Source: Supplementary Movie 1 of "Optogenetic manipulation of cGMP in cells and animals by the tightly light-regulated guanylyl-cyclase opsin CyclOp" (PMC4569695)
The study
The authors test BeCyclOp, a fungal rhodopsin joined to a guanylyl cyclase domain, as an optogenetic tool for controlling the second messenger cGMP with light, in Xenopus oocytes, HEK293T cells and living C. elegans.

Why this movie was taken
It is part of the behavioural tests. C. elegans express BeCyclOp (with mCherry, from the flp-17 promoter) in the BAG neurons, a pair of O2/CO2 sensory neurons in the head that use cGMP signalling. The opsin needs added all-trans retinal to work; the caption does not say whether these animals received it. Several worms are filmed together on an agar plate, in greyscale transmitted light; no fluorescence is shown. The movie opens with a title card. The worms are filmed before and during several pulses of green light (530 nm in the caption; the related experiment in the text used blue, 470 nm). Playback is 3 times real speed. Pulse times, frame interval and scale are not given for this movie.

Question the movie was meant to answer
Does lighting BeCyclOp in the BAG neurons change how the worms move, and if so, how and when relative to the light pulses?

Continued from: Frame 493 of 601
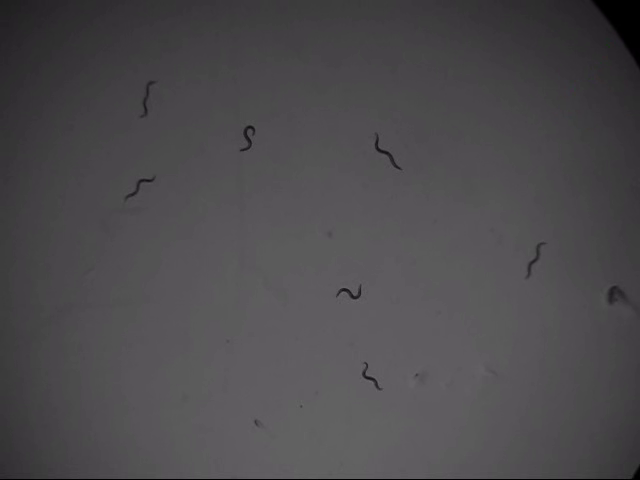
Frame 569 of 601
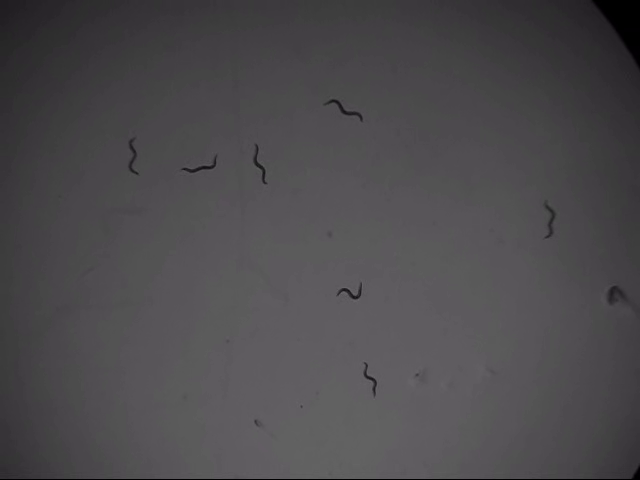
Forward drive picks up further in the dark, but much of the recovery had come before light-off, so this rise cannot be pinned to the end of BAG stimulation. The S-shaped worm completes the turn it began under light: its head closes against its tail in a loop within about ten frames, slides past, and leads the body off in a new direction. This is an omega turn, which in other work relies on strong head bending driven by neurons such as SMD and RIV. Following a reversal, it redirects the animal. The uppermost worm to the right creeps at first, then accelerates by mid-interval and follows its reoriented leading end for well over a body length.

The two leftmost worms quicken slightly around mid-interval, then ease, gaining about 1.5 body lengths each; the rightmost advances about one in an uneven rhythm. The formerly hooked worm stays frozen, and the lowest backs briefly, then reshapes.

Mean pace peaks about 50 frames into the dark, later than after the first pulse. Lingering cGMP or peptide signalling could delay it, but so could ordinary switching, and the worm that never moves shows that stillness does not require light.

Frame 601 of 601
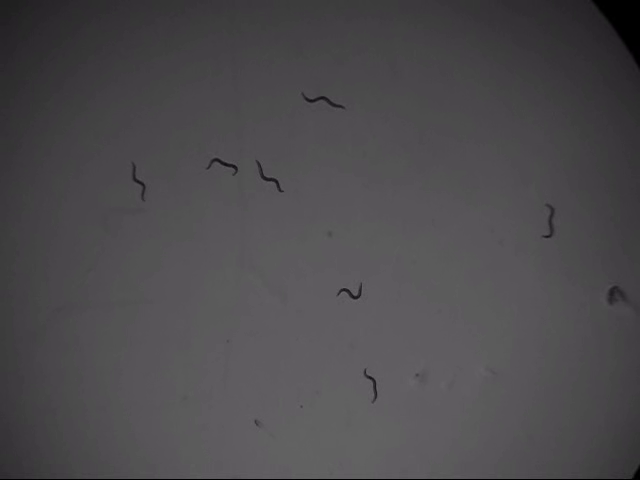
The forward motor programme runs in four worms as the movie ends, still in the dark, so any BAG brake from the second pulse has probably lifted. The leftmost worm, its neighbour and the uppermost each gain about half a body length or slightly more at 60 to 90 per cent of their first baseline pace, and the next worm gains somewhat less while its leading end swings to one side and its body follows.

The rightmost worm shifts slightly one way and then back for no net gain, perhaps a brief switch between forward and reversal circuits. The lowest creeps and the formerly hooked one stays frozen, so low drive again occurs without light.

Across both pulses, most crawling worms lost nearly all forward progress some 20 to 45 frames after onset, several reversed, and one or two kept going. This fits a partial and transient BAG brake through cGMP, joined by a push toward reversal. Worms also paused and reversed without light, but less together. Speed averaged over many worms, with retinal-free controls, is needed to separate BAG from direct light sensing.

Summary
BAG neurons normally use cGMP made by gas-sensing guanylyl cyclases to open TAX-2/TAX-4 channels, and their output tunes the interneurons that set crawling. BeCyclOp with bound retinal should make cGMP there directly under light; movement is the only readout here. Before light (frames 77-157), seven of eight worms crawled forward, and mean progress over all eight was about 0.8 to 0.95 body lengths per 40 frames. During pulse one (159-207) it fell gradually to about 0.1 near frame 200: one worm kept most of its pace, one slowed and partly recovered, two nearly stalled and two reversed. In the dark it recovered to about 0.65 by frame 235, then became uneven (to 409) as worms paused singly and one left the field. During pulse two (411-491), three of four moving worms nearly stopped together around frames 430-450, two others backed up, and crawling partly resumed before light-off. Afterwards (493-601), one worm completed an omega turn begun under light, another accelerated, and four were crawling at the end.

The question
The movie largely answers how and when, but not why. Illumination is followed by slowing and reversals, not by an instant or complete stop: onset (157-159, 409-411) and offset (207-209, 491-493) change nothing at once, and the effect builds over some 20 to 40 frames. Mean signed speed dropped by about 0.55 and 0.3 body lengths per 40 frames after the two onsets, more than at any tested moment in the dark, where the largest drop was about 0.24. Slowing and reversals also occurred in the dark, but staggered, and one worm crawled through both pulses. Two pulses and eight worms are few, retinal treatment is unknown and no retinal-free control is shown, so the movie fits a BAG brake through cGMP but cannot show that BeCyclOp in BAG caused it.

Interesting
First, slowing was joined by reversals under light (two worms in pulse one, two in pulse two), one leading into an omega turn. A CO2 rise, which excites BAG and other neurons, also slows worms off food and then raises reversals and turns (PMC3115024), so cGMP in BAG might engage part of that avoidance programme. Confidence is moderate for the events and low for the link, since one worm also reversed in the dark and touch could have prompted one reversal. Scoring reversals and omega turns in many worms, with AVA imaged, would test this.

Second, the brake faded while light stayed on in pulse two, and two worms began to pick up just before the end of pulse one. BAG or its targets may adapt, phosphodiesterases may catch up, or the opsin may bleach, as reported in continuous light (PMC5967339). Confidence is moderate for the fading and low for its cause. Longer pulses with cGMP and calcium imaging in BAG would separate these.

Third, one worm stayed nearly in place throughout, reshaping and hooking in some dark intervals but freezing in others. It could be quiescent or injured; its stillness before light argues against BAG stimulation as the cause. I am confident of the behaviour but not the cause. Retesting the same individual with touch, food and light would help.

